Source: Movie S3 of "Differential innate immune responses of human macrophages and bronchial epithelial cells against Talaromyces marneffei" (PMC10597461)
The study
T. marneffei is a thermally dimorphic fungal pathogen, thought to infect people through inhaled conidia (spores). The authors put live conidia together with cultured human macrophages or human bronchial epithelial cells (hBECs) and study how the host cells respond and what becomes of the fungus.

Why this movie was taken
It is the higher-magnification (40×) live recording of hBECs with conidia; a companion movie shows 20×. hBECs were seeded in six-well plates the day before, then conidia of strain PM1 (the untagged parental strain) were added at 3 per cell. Filming began 1 h after adding conidia, with one image every 5–10 min over a 24-h period, on an inverted microscope. The exact interval for this file is not stated. Single greyscale panel; no fluorescent marker is described for the live imaging. No clock or scale bar is visible in the first and last frames.

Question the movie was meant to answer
How do bronchial epithelial cells and conidia behave, separately and towards each other, when kept together for about a day?

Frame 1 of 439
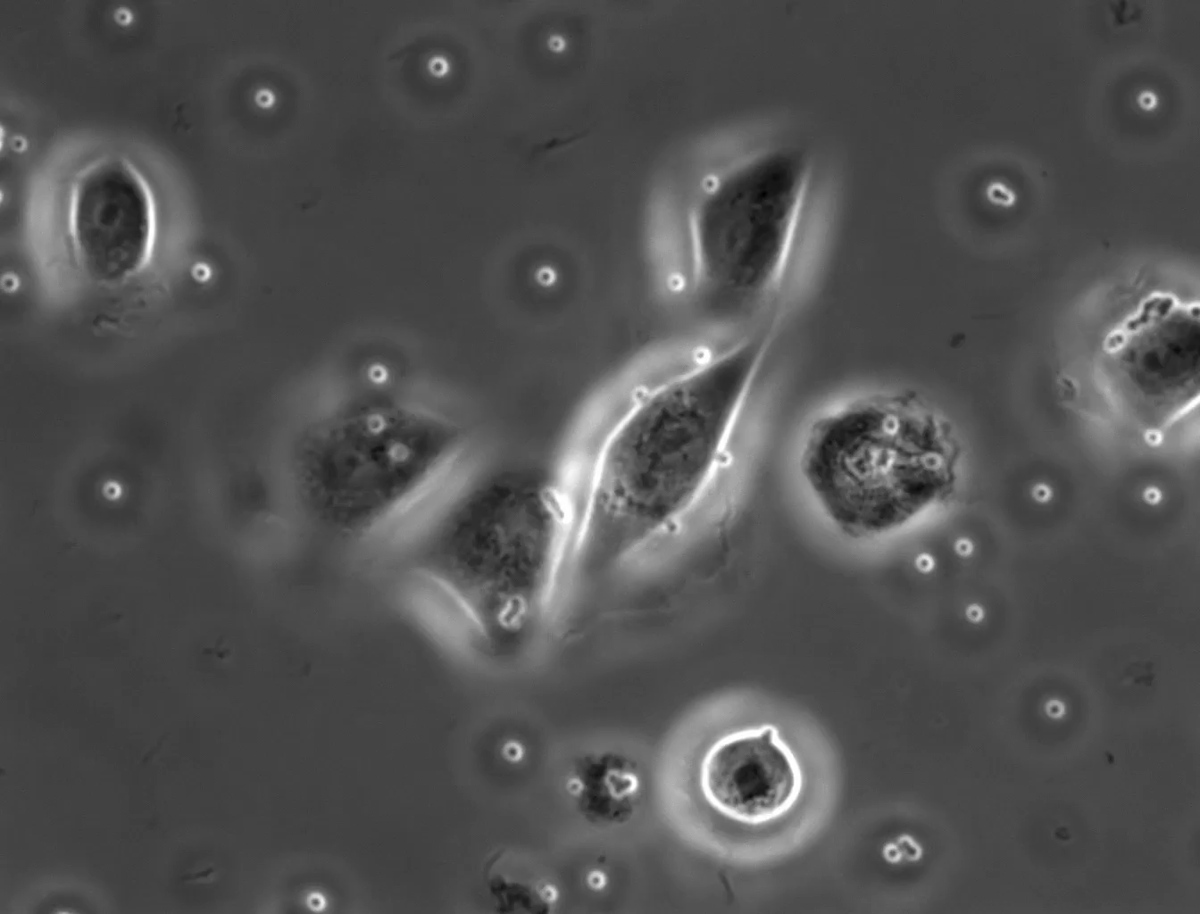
Bronchial epithelial cells line the airways and are among the first cells an inhaled conidium meets. Normally they form a joined barrier, but in this field they are sparse, so each has free edges and room to crawl. They are not professional phagocytes, yet in electron micrographs of a bronchial line (BEAS-2B) they had engulfed *T. marneffei* spores after 2 h of co-culture (PMC6966331). *T. marneffei* conidia cannot move themselves; other work shows they stick to laminin and fibronectin (PMC5488042), and that they can germinate at 37 °C, directly into yeast inside macrophages (PMC2777384). The movie therefore asks whether contact leads to adhesion, uptake, killing or fungal growth.

About 1 h after mixing, the conidia still look ungerminated: small, round, phase-bright bodies, single or in short clusters, with no germ tubes. Many lie on bare substrate, while others sit along the edges of the spindle-shaped central cells or overlie cell bodies. One plane cannot tell whether those are attached or internalised. Several epithelial cells are spread and tapered, so they are adherent. One below them is round and bright-rimmed with a small protrusion, so it is poorly spread, perhaps dividing, detaching or dying. The dark, rough-surfaced cell carrying conidia, and the small granular remnant nearby, are probably damaged or dead.

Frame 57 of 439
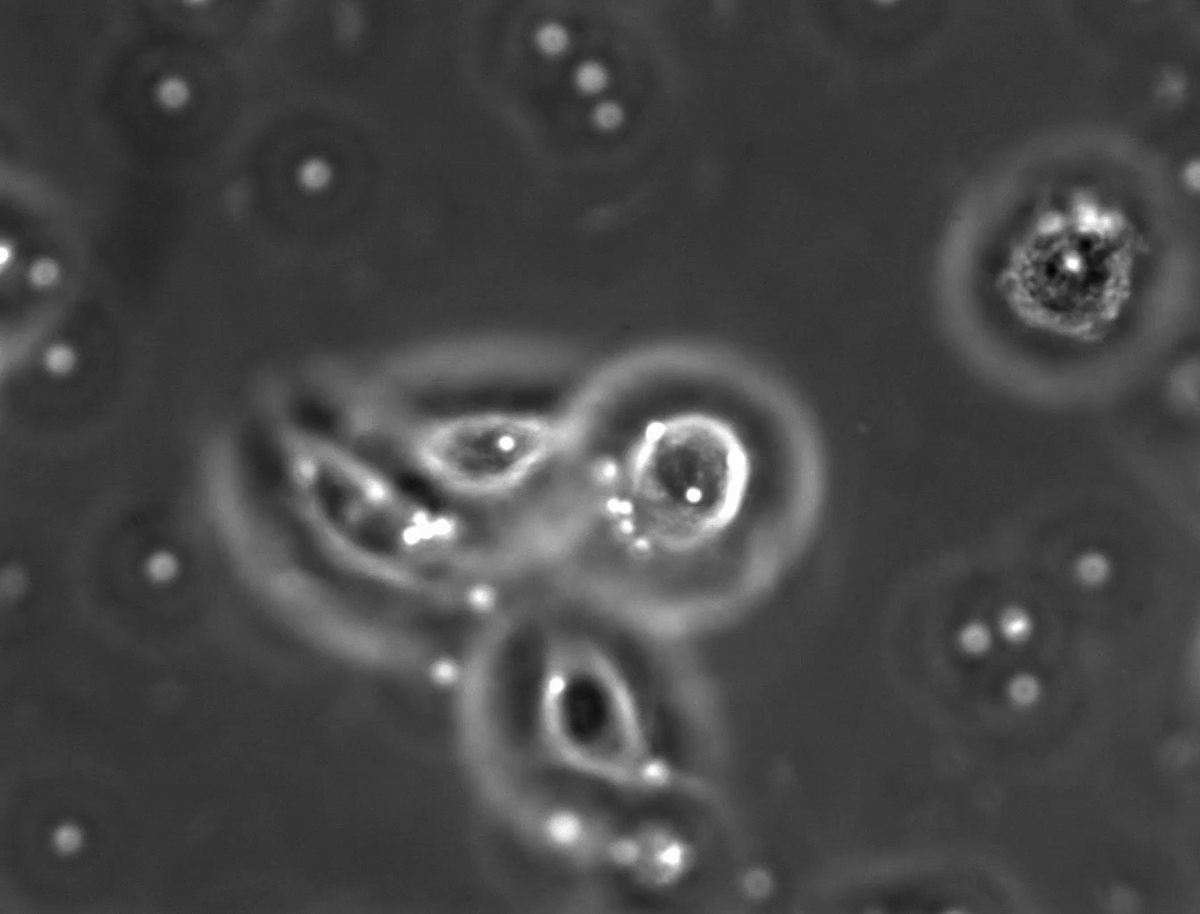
The epithelial cells are crawling and repeatedly changing shape, probably through actin-driven protrusion and actomyosin pulling in the rear. One extends a thin ruffled edge early on, neighbours stretch into long spindles, and several now look shorter and rounder. That could be normal motility or weakening adhesion; the focal shift exaggerates their bright edges.

This movement makes the encounter one-sided. Isolated conidia on bare substrate hold nearly the same spacing, including the trio right of the cells, so the crawling cells bring about contact. Conidia gather along cell margins and travel with the cells, sometimes in clumps, which supports firm binding. Those over cell bodies may be internalised, but this view cannot prove it. No germ tubes are visible, and defocus prevents judging swelling.

The round cell noted earlier was probably alive, since it later flattened and elongated. The rough, dark cell shifted early, then stayed put, granular and carrying conidia, consistent with a loosely attached dying cell.

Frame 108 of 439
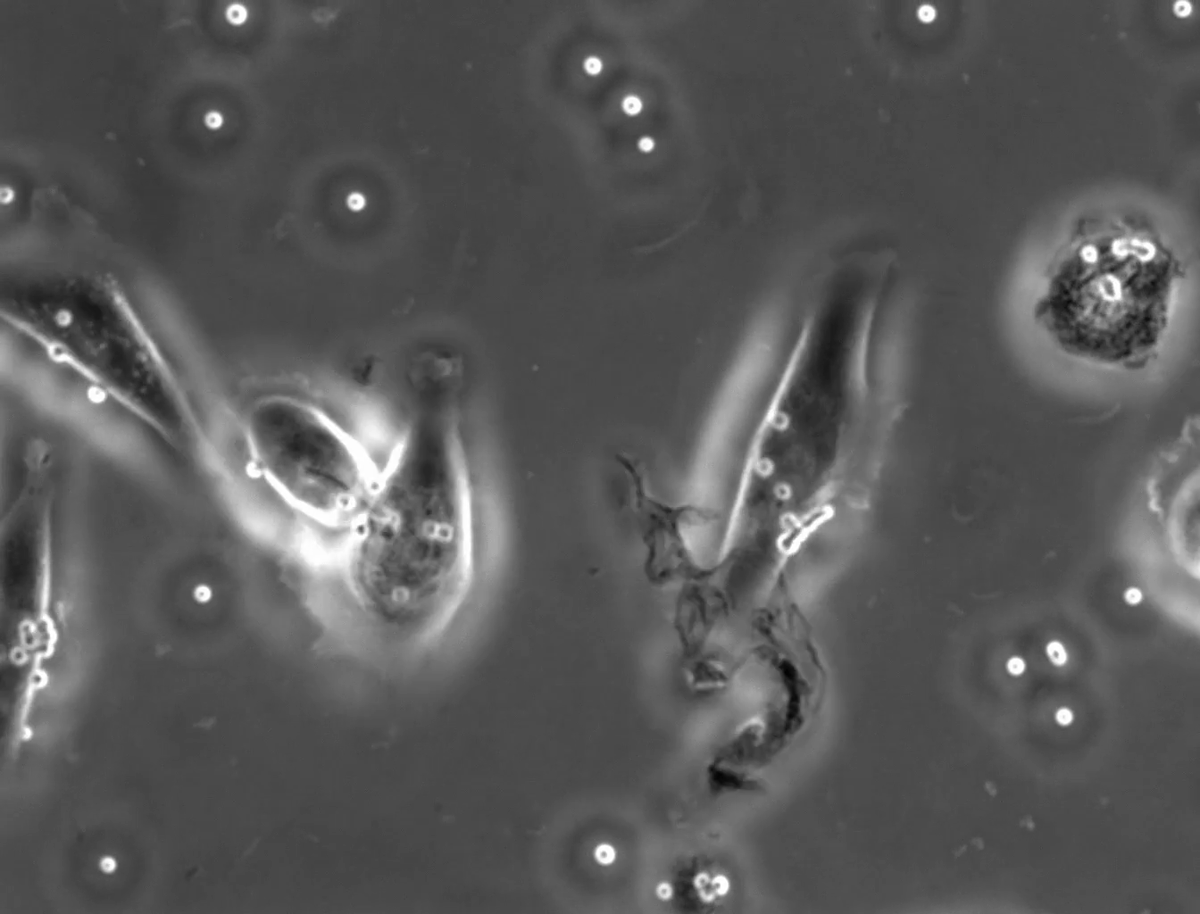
The epithelial cells are still vigorously motile and are carrying conidia with them. The cluster has broken up, scattered and partly regrouped, and cells that had rounded spread again into spindles or teardrops. That reversibility argues against the failing adhesion I raised earlier and fits cycles of protrusion and contraction.

Binding survives this motion. The cell at right kept its chain of conidia while crossing the field and turning; another, while rounded, stayed tethered to a conidium by a thin thread, probably a retraction fibre. Several conidia over cell bodies now appear as faint rings, unlike the bright free ones. This is consistent with uptake into cytoplasm, but conidia lying above or beneath the cell could look similar.

With sharper focus, isolated conidia remain round and without germ tubes. The wrinkled sheets now touching the right-hand spindle drifted in from the field's edge before reaching it, so they are loose material, perhaps matrix or membrane shed elsewhere, rather than something this cell drew out. The rough, dark cell remains inert.

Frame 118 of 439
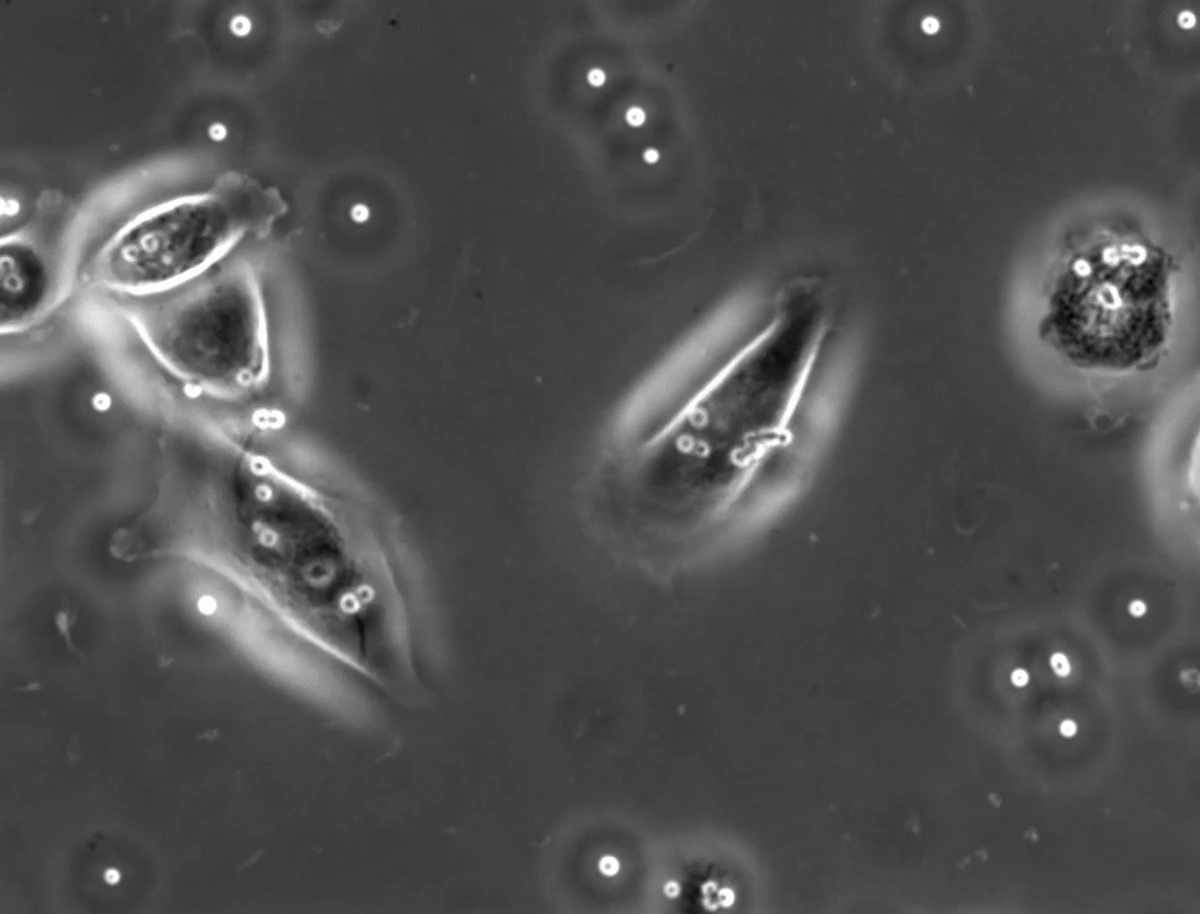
The epithelial cells are redirecting their movement and, as they do, sorting conidia into carried and abandoned ones. The lower cell of the former touching pair pulled in its tail, became compact, then spread away from its partner with broad thin lamellae, probably by shifting actin assembly to a new edge while myosin retracted the old one. Its conidia travelled with it. The right-hand cell now has a broad margin opposite its narrow tail and still holds its chain of spores.

Contact does not guarantee capture: a spore beside the left spindle stayed on the substrate when that cell withdrew. A conidial pair at the junction was left in the gap as the two cells parted, with a fine strand, perhaps a retraction fibre, reaching toward the lower cell. Fainter rings moving with the cell bodies remain compatible with uptake or surface binding. No germ tubes are visible.

The wrinkled sheets drifted over the right-hand cell and out of the field, leaving the cell and its spores in place.

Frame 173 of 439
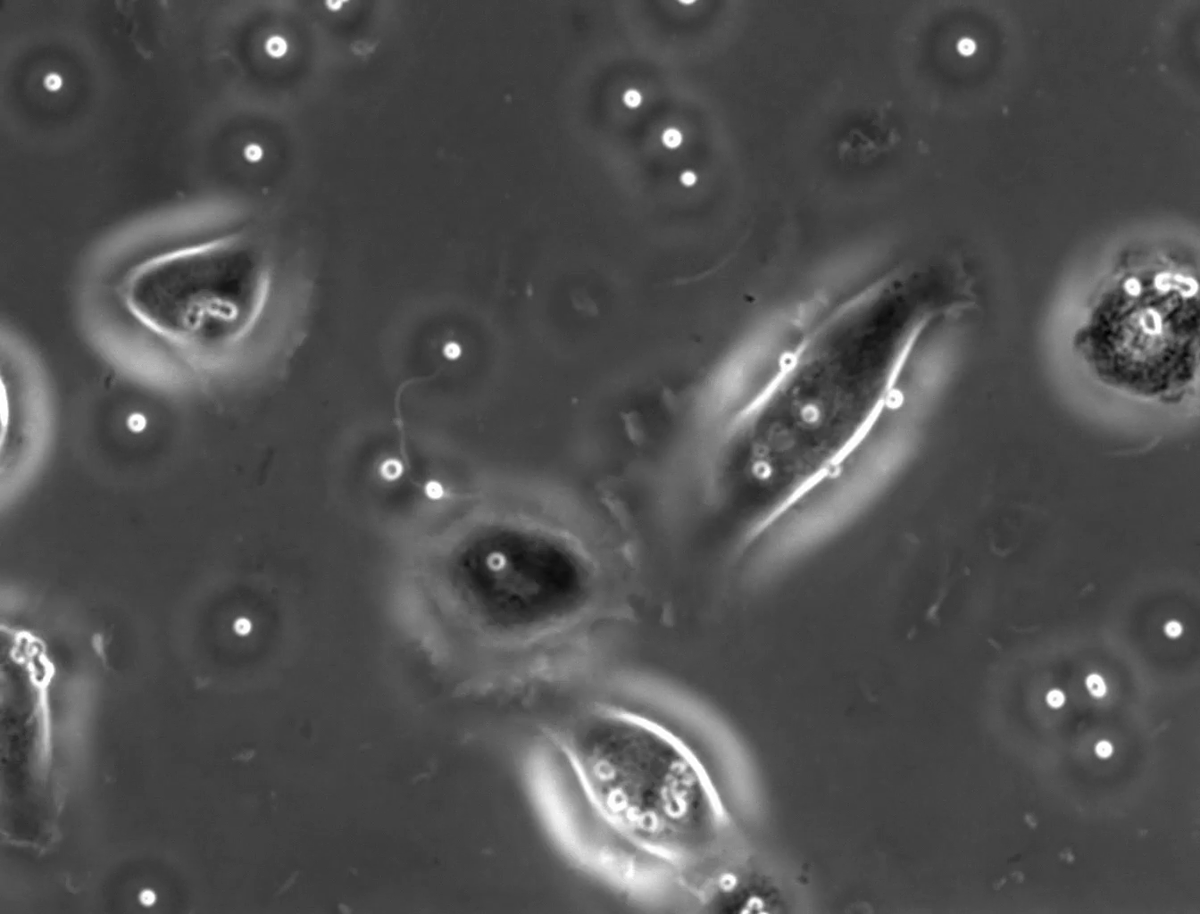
The epithelial cells meet, press together and separate again without forming lasting junctions, while conidia stay with the cells that bound them. The former lower-left spindle crossed to the chain-carrying cell, lay against it, then withdrew trailing a long tail; it is now the right-hand cell. The chain-carrier next touched a third cell arriving from the left cluster and parted from it too. Such repulsion resembles contact inhibition of locomotion, though weak cadherin adhesion could also explain it.

The chain-carrier kept its trio and its cluster near the cell body through both encounters, and apparently gathered one more: a lone conidium on the substrate below disappeared as the cell reached it, and a bright spore then moved with its margin. Stable retention fits uptake or firm surface binding.

The migrating spindle left conidia joined by a long, bending thread. Its appearance as the cell departed favours a retraction fibre over a germ tube. Free conidia remain round and ungerminated, and their hosts remain motile.

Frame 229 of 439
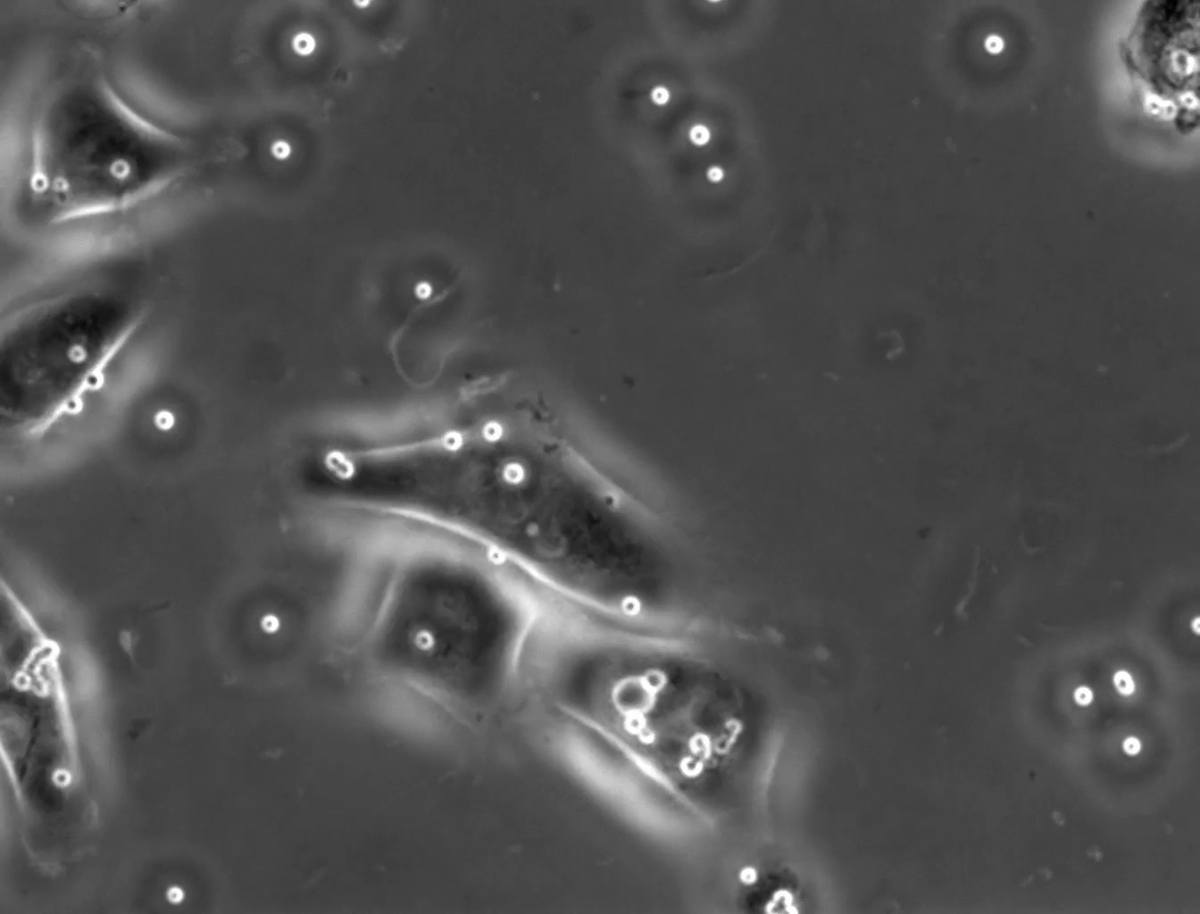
The most heavily loaded cell has probably formed a fluid-filled vacuole among its conidia. A clear ring, wider than any spore, appeared midway through the interval, narrowed as the cell compacted, then rounded and enlarged as it spread. That pliability favours a membrane compartment over a swollen, rigid-walled conidium. With spores on its rim, it may be a spacious phagosome or macropinosome, which strengthens but does not prove uptake.

Migration also let a cell recover abandoned spores. The right-hand spindle rounded up, respread across to the thread-linked conidia and apparently took up the lower two along its margin. The third was dragged out of place but left on the substrate with its thread looped and slack, behaving more like a flexible retraction fibre than a germ tube. The three central cells then drew close together.

The rough, dark cell did not stay put: it drifted and turned without spreading, as loosely attached, probably dead material would. Free conidia remain ungerminated.

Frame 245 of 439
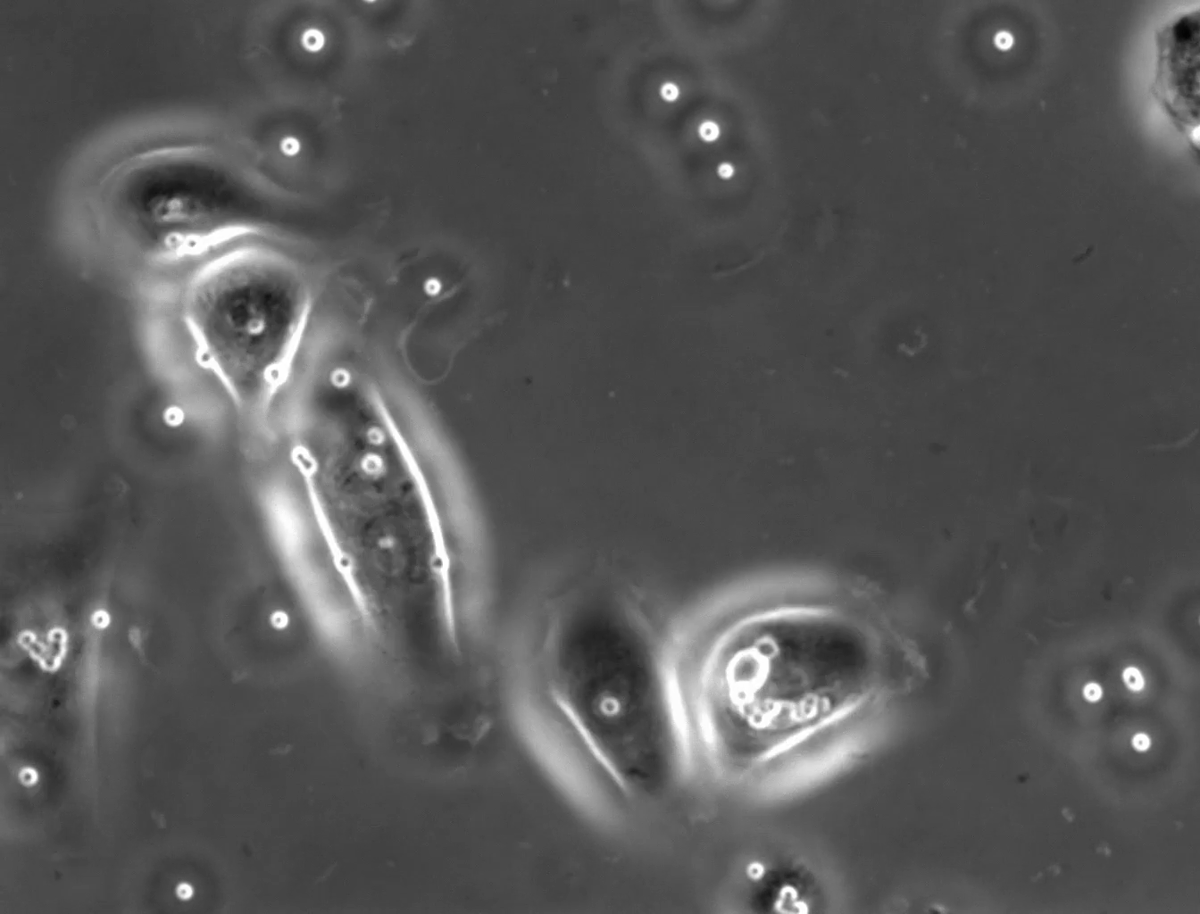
The epithelial cells have swapped partners, again without forming a lasting junction. The small cell with one conidium rounded up, slid along the large spindle and now presses against the heavily loaded cell. The spindle pulled away, spread broad ruffled lamellae, probably through branched-actin assembly, then lengthened toward two cells arriving from the left.

The carried spores survived this remodelling. A conidium on the spindle's lower margin came to overlie its body as the lamella spread past it, then returned to the edge as the cell narrowed. Edge position therefore says little about whether a spore is inside or outside.

In the heavily loaded cell, the vacuole stretched between spores at its two ends, then shortened again, supporting a soft membrane compartment. Its scattered spores drew into one cluster, perhaps through cell compaction or transport of phagosomes. The stranded spore and its thread barely changed, and free conidia show no germ tubes.

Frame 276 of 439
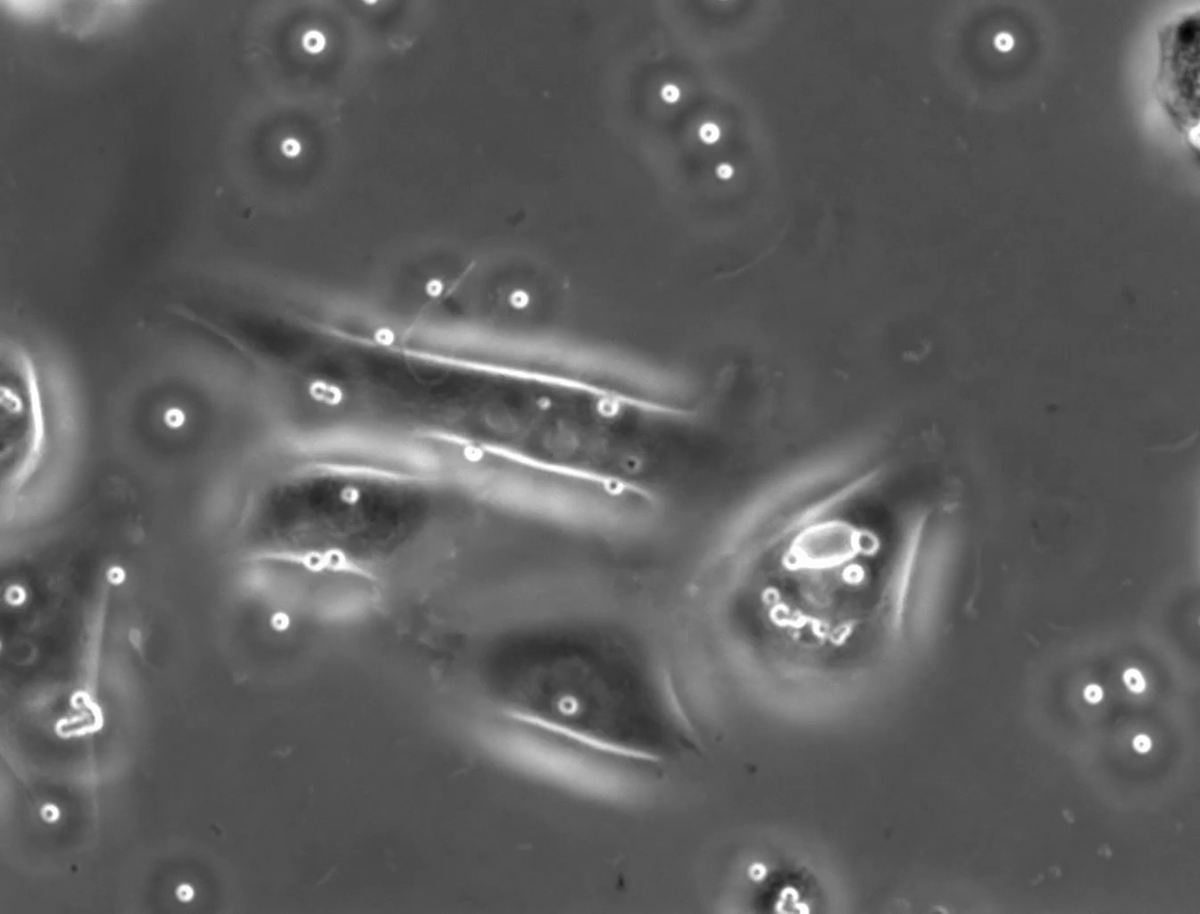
The large spindle has repolarised, and that turn shows at least one of its conidia was held only at the surface. It spread a broad lamella, swung round, stretched toward the heavily loaded cell, then shortened and broadened its tip, perhaps another contact-triggered retraction. As it moved off, an edge spore it had apparently been carrying stayed on the substrate beside the stranded one. Binding can therefore fail, whereas spores over its body travelled on. Its margin also met the stranded spore without collecting it, and the thread was bent again but not visibly lengthened, further favouring a retraction fibre.

The loaded cell's vacuole has enlarged and become lens-shaped, with spores at its ends, probably through fluid uptake or membrane fusion. The nearby cluster opened into an arc, so that gathering was reversible. This cell separated from its one-spore neighbour, while the three-spore cell slid clear of the spindle with its load intact. Both the carriers' motility and the free conidia's lack of germ tubes persist.

